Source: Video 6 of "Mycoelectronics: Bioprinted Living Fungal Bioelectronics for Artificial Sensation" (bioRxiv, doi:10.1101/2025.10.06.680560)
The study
The authors print and grow living mycelium of the fungus Benniella erionia across soft graphene electrodes and test it as a temperature sensor. They also use microscopy and solid-state NMR to examine the fungal cells during heating.

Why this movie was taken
It is part of the work on what happens inside the hyphae when they are warmed. It is a single greyscale, blue-tinted view of living hyphae. The text refers to real-time confocal microscopy, but the frames look like transmitted light, and no dye or fluorescent marker is stated for this movie, so brightness should not be read as a reporter. The first frame carries no temperature label; the last is labelled "35 degrees Celsius thermal stimulation". The printed scale bar is 0.5 µm. "4 x" is also printed, probably the playback speed, but this is not explained. No clock is shown, and the frame interval and total real duration are not given. Many of the file's frames are repeats.

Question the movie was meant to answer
Does the visible content of the hyphae change with thermal stimulation and, if so, how, where and how soon?

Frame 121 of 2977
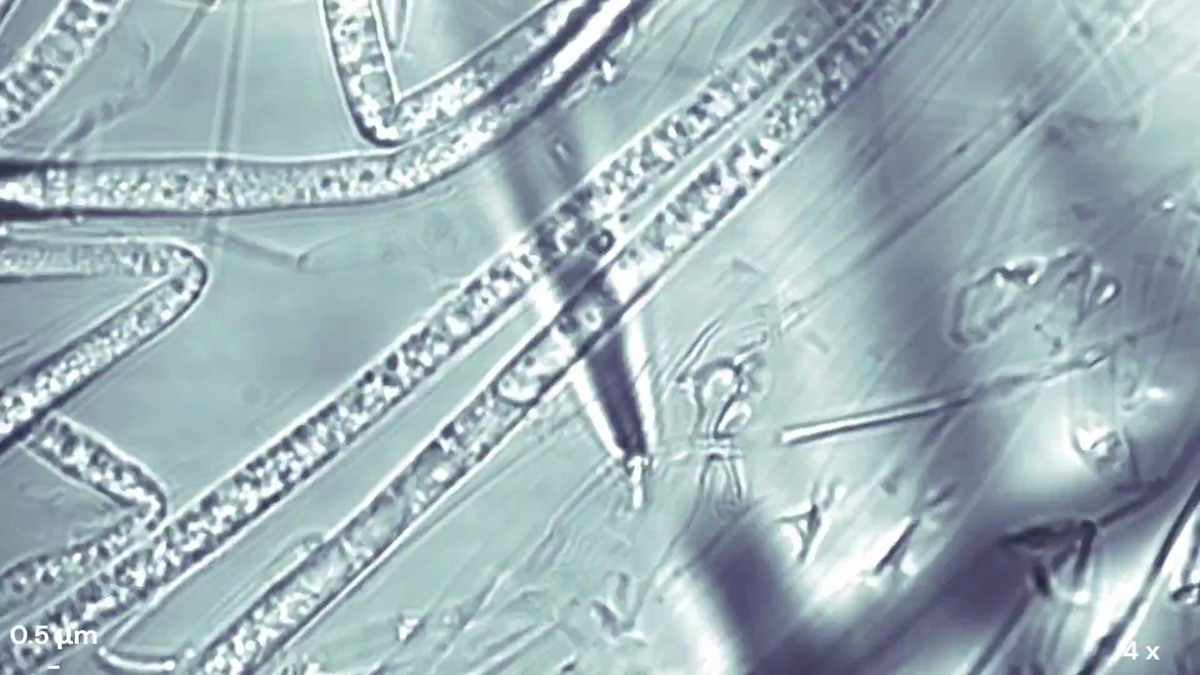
These are living hyphae of Benniella erionia, a soil fungus in the Mortierellaceae. In this family, hyphae are typically tubes with few cross-walls, so many nuclei share one continuous cytoplasm. A rigid wall holds the turgor pressure, while pressure-driven bulk flow and motor proteins on the cytoskeleton move organelles along the tube. Relatives also store much of their carbon as lipid droplets.

Before any temperature label appears, the hyphae look intact and densely filled: their walls run smooth and parallel, with no collapse or leakage, and refractile granules crowd the lumen. Many are probably lipid droplets, mixed with small vacuoles and other organelles, but without a dye refraction alone cannot identify them. The contents already differ between neighbours. Of the two long parallel hyphae, one is evenly packed, while the other has a stretch with sparser granules and a larger, clear, vacuole-like body, so uneven filling later need not be caused by heat. Fainter, granule-free filaments nearby may be emptied hyphae or lie out of focus.

Warming could speed transport, alter membrane fluidity, or make droplets and vacuoles fuse or redistribute. The test is whether granule movement, size or packing changes inside these walls; a single still cannot show whether the cytoplasm is streaming now.

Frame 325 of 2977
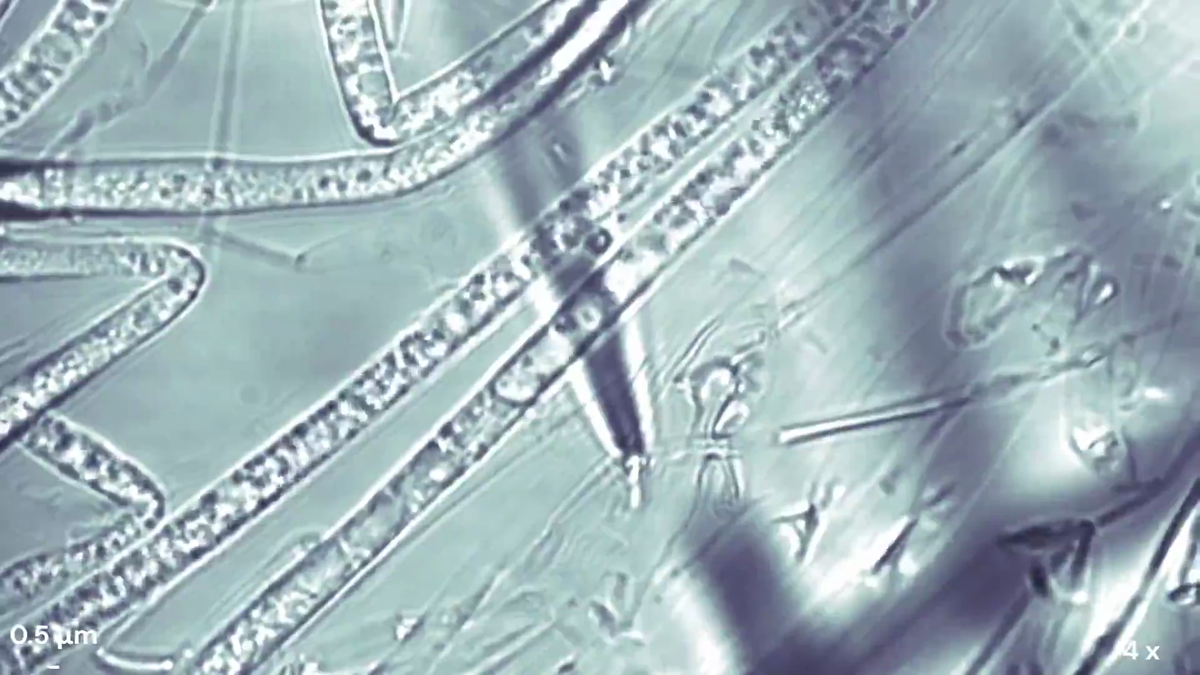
The cytoplasm is already moving before any temperature label appears, but unequally, which the first still could not show. In the far stretch of the second parallel hypha, beyond its vacuole-like body, the coarse packing repeatedly loosens and re-forms while the walls keep their width, so contents are churning inside an intact tube. In the first hypha, by contrast, most granules can be matched from view to view and nearly keep their order. They only creep together along the tube, by about a twentieth of a hyphal width over this interval.

The large vacuole-like body and the rounded bodies near it follow only a slight drift shared by the whole field. Motors probably carry or jostle small organelles past larger, wedged or tethered ones in the second hypha, although slow flow around them, or Brownian jiggling, could contribute. Tighter packing or more tethering would explain the quieter first hypha.

This motion is the baseline, local churning in one hypha and a barely perceptible common creep in its neighbour: a heat response must exceed or differ from it.

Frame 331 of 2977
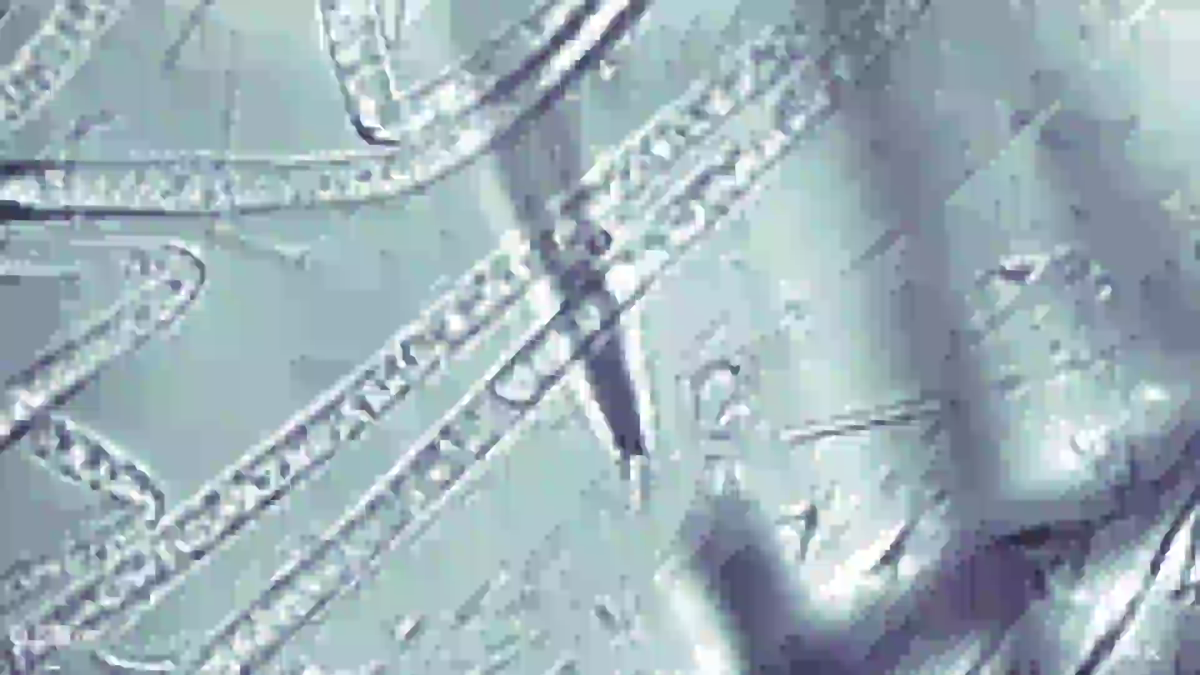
The hyphae show no resolvable change over these few frames. Walls, bends and hyphal widths are the same, so the tubes remain turgid and intact, and the large vacuole-like body in the second parallel hypha stays where it was. The contents seem to coarsen and lose their fine granules, but this affects the medium and empty background as well, so it is image degradation and should not be read as granules fusing, dissolving or leaving.

A few larger dark bodies can be matched, one inside the hairpin bend and two in the neighbouring gently curved hypha, and none has visibly shifted. Over this short interval they are therefore not being swept along quickly, although slow drift or motion of the small granules cannot be excluded. No temperature label has appeared, so nothing here can be assigned to warming, and the earlier, sharper views remain the better baseline for granule size and packing.

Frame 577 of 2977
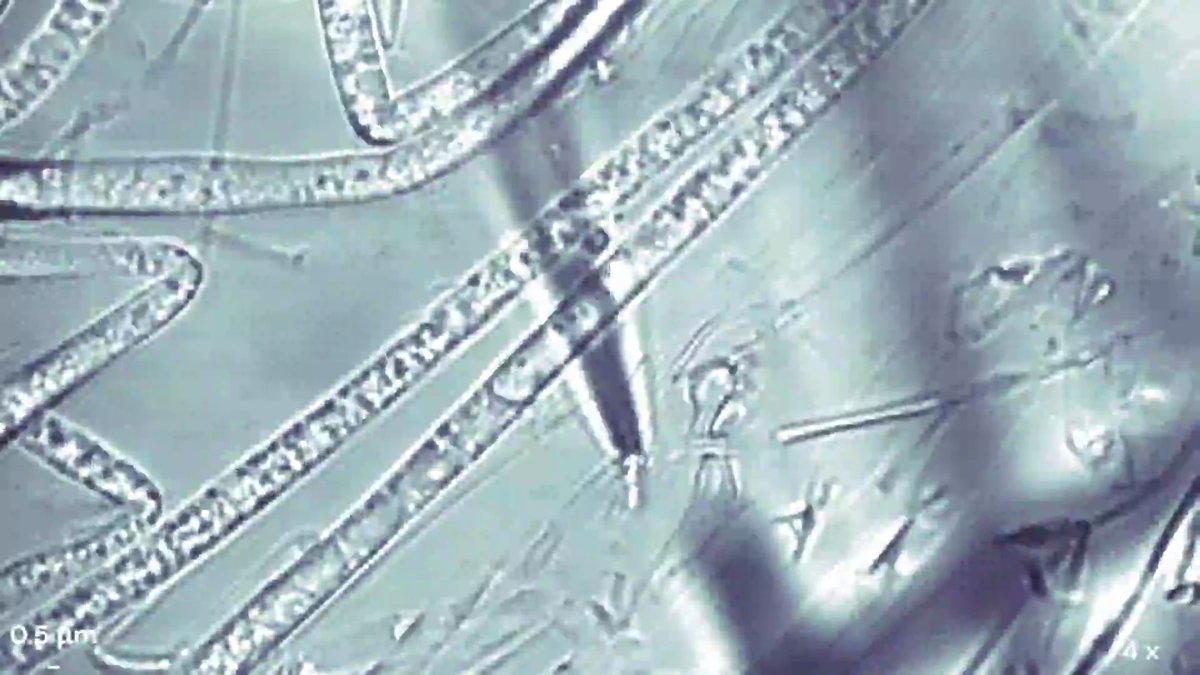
The hyphae hold a steady, densely packed state over this interval, and no temperature label has appeared, so this still belongs to the baseline. Fine granules become visible again along the two parallel hyphae, but detail returns to the surrounding medium too, so the cells have not made new droplets. This supports the earlier reading that the apparent coarsening was image degradation.

In the second parallel hypha, the large vacuole-like body and the smaller rounded bodies beside it keep their places relative to the medium, and the neighbouring stretch remains less densely granular than the first hypha. Small dark spots over the vacuole-like body could be organelles lying above or below it, or inclusions within it. In the first hypha the granules keep their order and go on creeping together along the tube, by less than a tenth of a hyphal width. That is far slower than rapid bulk streaming; a very weak pressure-driven flow or slow motor-driven movement of a crowded cytoplasm could produce it. Walls and widths are unchanged, so turgor shows no visible loss.

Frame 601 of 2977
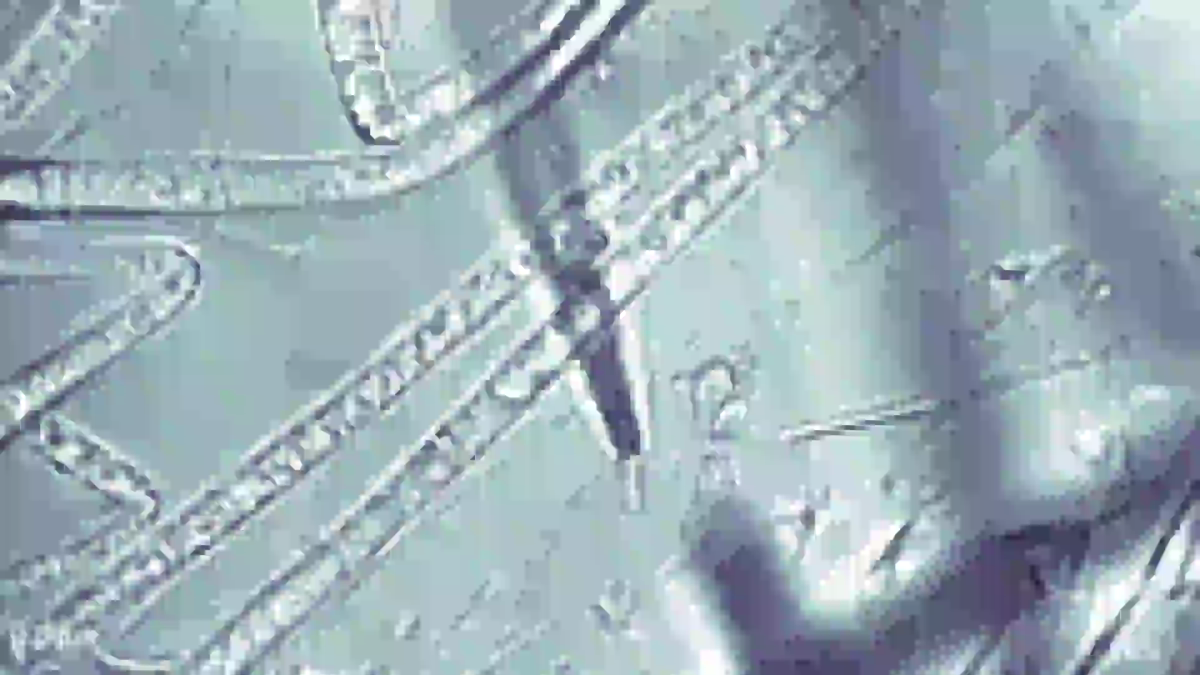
The hyphae remain in their baseline state, turgid and packed, with no resolvable biological change and still no temperature label. The granules seem to merge into blocky patches and thin out, most noticeably in the two parallel hyphae, but the surrounding medium and the printed scale label lose detail at the same moment. This is the image degradation seen once before, not droplets fusing or the cytoplasm clearing.

The larger features that survive the loss of detail keep their places. The vacuole-like body still fills its stretch of the second parallel hypha, and the walls, hairpin bend and hyphal widths match the previous view. Sustained turgor and a body that is probably wedged or tethered in the lumen would explain this stability. Slow transport or jostling of small granules could continue unseen, so this view should not be used to judge granule size or number when heating begins.

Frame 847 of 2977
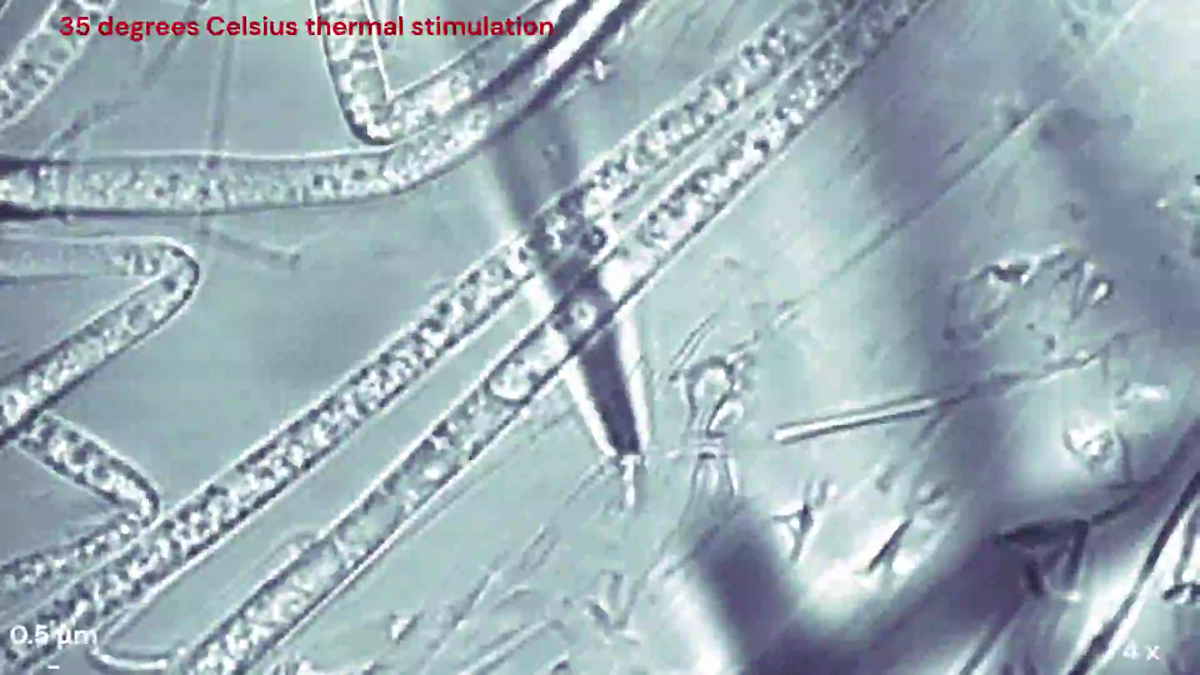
The hyphae have entered the heating phase without a visible structural response so far. The 35 °C label appears during this interval, but the hyphal walls, bends and widths match the baseline, so turgor is holding and no cell leaks or collapses. The large vacuole-like body and the rounded body farther along the second parallel hypha keep their places, with no sign of swelling, fragmentation or fusion. Dense granules stand out again along both parallel hyphae, but this sharpening began before the label and also affects the medium, so it is image recovery and not heat-induced droplet formation.

Hyphae this thin should warm almost as fast as their surroundings, yet the label does not show when the medium reached 35 °C. Many Mortierellaceae grow best at cooler temperatures, so this is probably a stressful warming. Membrane fluidity, cytoplasmic viscosity and motor speed could change early without altering organelle size or position; any small-granule rearrangement here does not clearly exceed the baseline motion.

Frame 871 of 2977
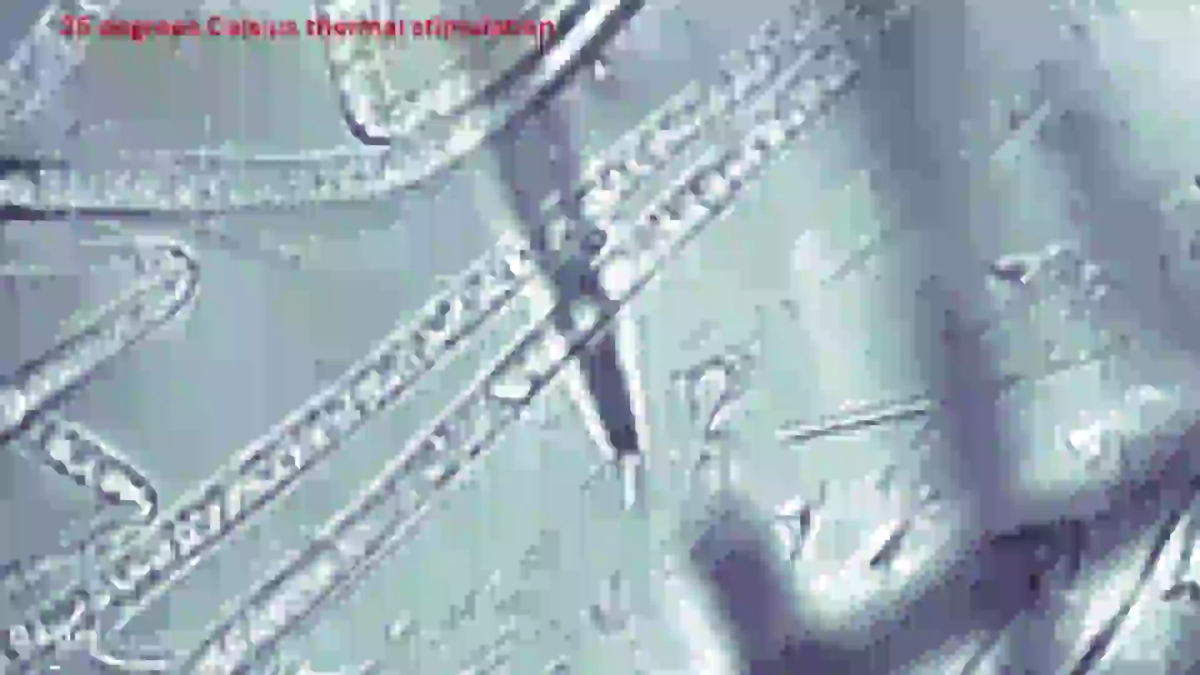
The hyphae show no resolvable response to heating over this short interval. Up to the final view, the dark bodies inside the hairpin bend keep their places and the fine granules of the neighbouring, gently curved hypha rearrange only slightly, within the baseline jostling. Organelles therefore remain confined or tethered, with no sign that warming has set off rapid bulk streaming.

The abrupt loss of granules in the last view is image degradation: the label blurs too, and the same loss occurred twice before heating at the same frame spacing, so it should not be read as droplets melting or the cytoplasm clearing. The walls that remain visible keep their course and width, and the vacuole-like body stays in place, so there is no visible collapse or turgor loss. Any early change in membrane fluidity or motor activity would probably be invisible here without a marker.

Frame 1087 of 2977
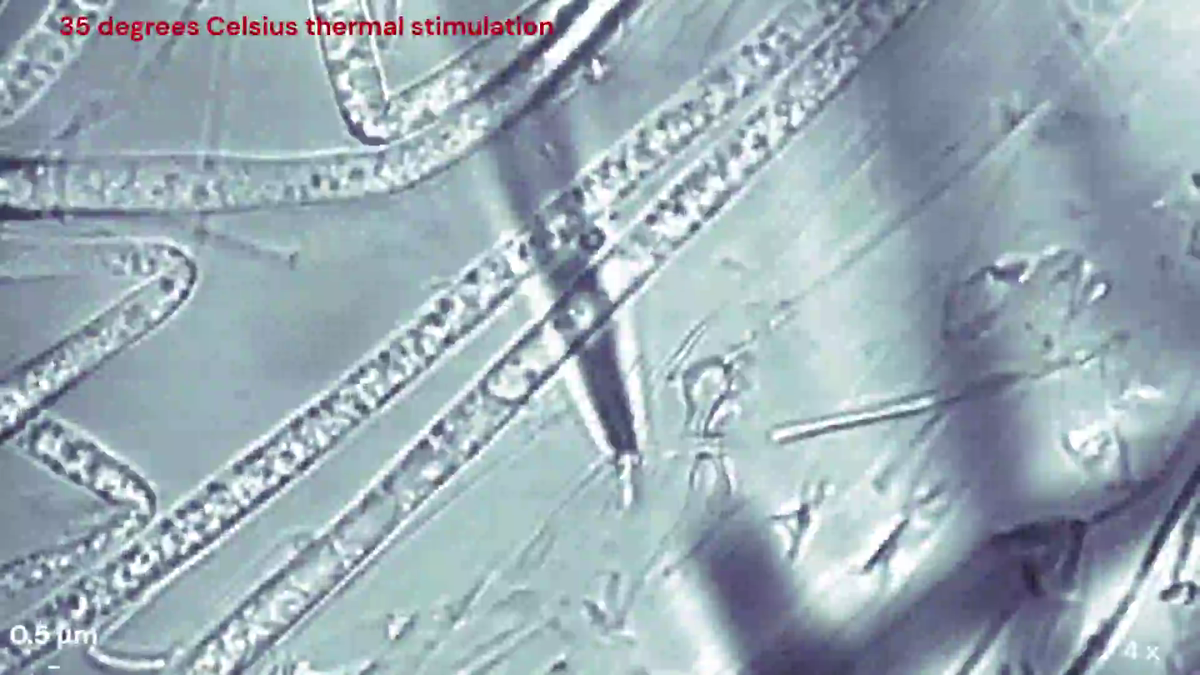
The hyphae keep their internal organisation through this stretch of heating, with no resolvable response. Granules reappear along both parallel hyphae, but the label and the granule-free filaments outside them sharpen too, so this is image recovery and confirms that the earlier loss was not droplets melting or cytoplasm clearing.

With detail restored, the first hypha is still evenly packed with discrete granules. The second still has its large vacuole-like body, the rounded body farther along, and a paler, finer-grained stretch between denser regions. That difference predates heating, so warming has neither mixed the contents nor fused the larger compartments. Small granules vary in position no more than at baseline.

Smooth walls and unchanged widths suggest turgor is holding. If many granules are lipid droplets, little optical change is expected: storage oils in related fungi are rich in unsaturated fatty acids and probably already liquid before warming. Membrane or metabolic responses could therefore proceed unseen.

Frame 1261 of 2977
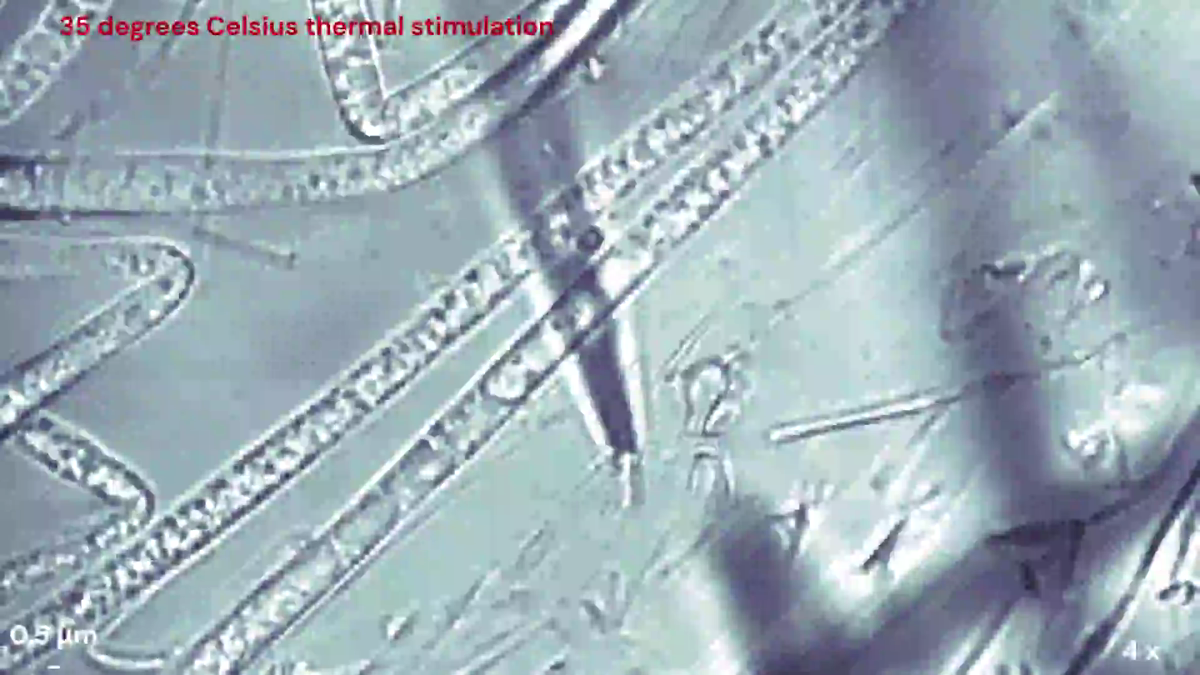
The hyphae continue through the 35 °C stimulation without a visible change in their internal organisation. The large vacuole-like body, the rounded body farther along and the paler stretch of the second parallel hypha all keep their places, and the body shows no clear swelling or shrinkage. Together with unchanged wall courses and widths, this argues against a large shift of water between vacuole, cytoplasm and medium, though smaller osmotic adjustments would be missed.

The granules blur and then partly return, but the label and the medium degrade too, so this is image loss and not clumping or dispersal. Dark granules in the gently curved hypha remain less distinct than before for the same reason, which leaves small-scale movement unresolved.

In other fungi, early heat responses include chaperone induction and membrane-lipid adjustment. Similar changes could be under way here, but this unlabelled view cannot show them.

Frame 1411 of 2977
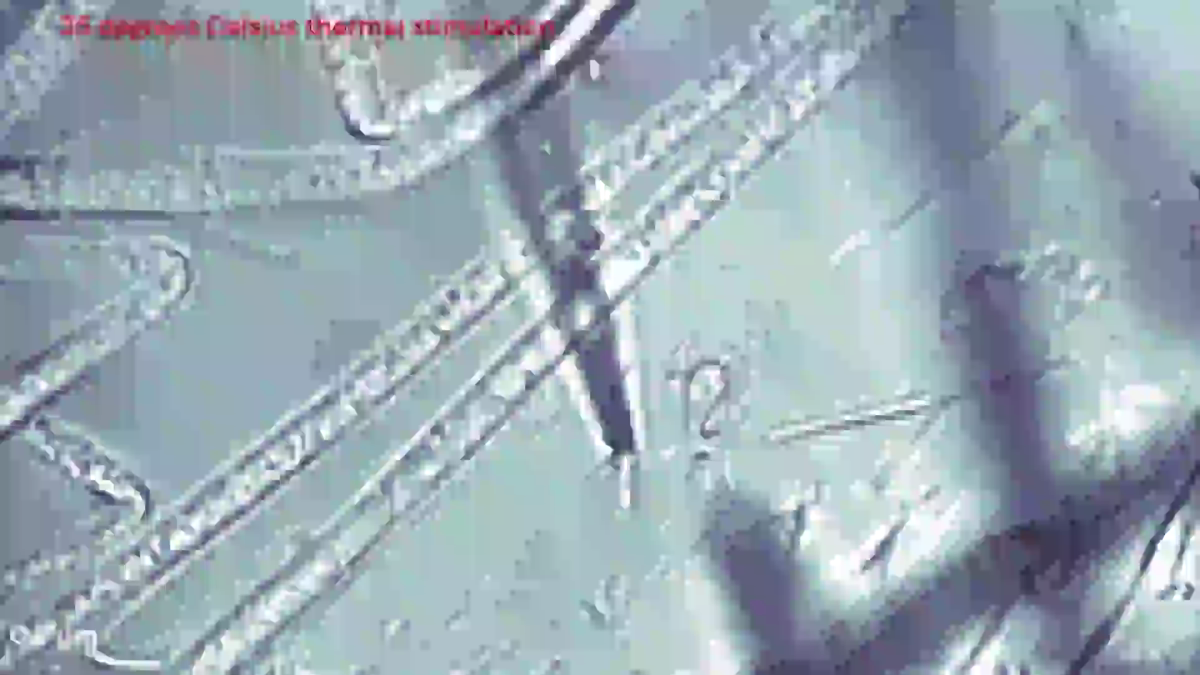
The contents of the first parallel hypha are beginning to move faster under 35 °C stimulation. Its granules keep their order but slide together along the tube, toward the shadowed crossing where a dark, out-of-focus body overlies both hyphae. The rate is now roughly twice the creep seen before heating, though still slow, at well under a tenth of a hyphal width over this interval. Granules sliding in step suggest bulk flow of a crowded cytoplasm more than independently driven organelles. Warming could lower viscosity or shift water between parts of the tube, but the creep predates heating and there is no unheated control.

The effect is local. Dark granules in the gently curved hypha keep nearly the same spacing and place, so organelles there remain confined. The second parallel hypha keeps its large vacuole-like body and paler stretch until just before the end, and these compartments do not visibly fuse or empty. The sudden loss of granules in the last view also garbles the label and breaks up the medium, so it is image degradation, not lysis or clearing.

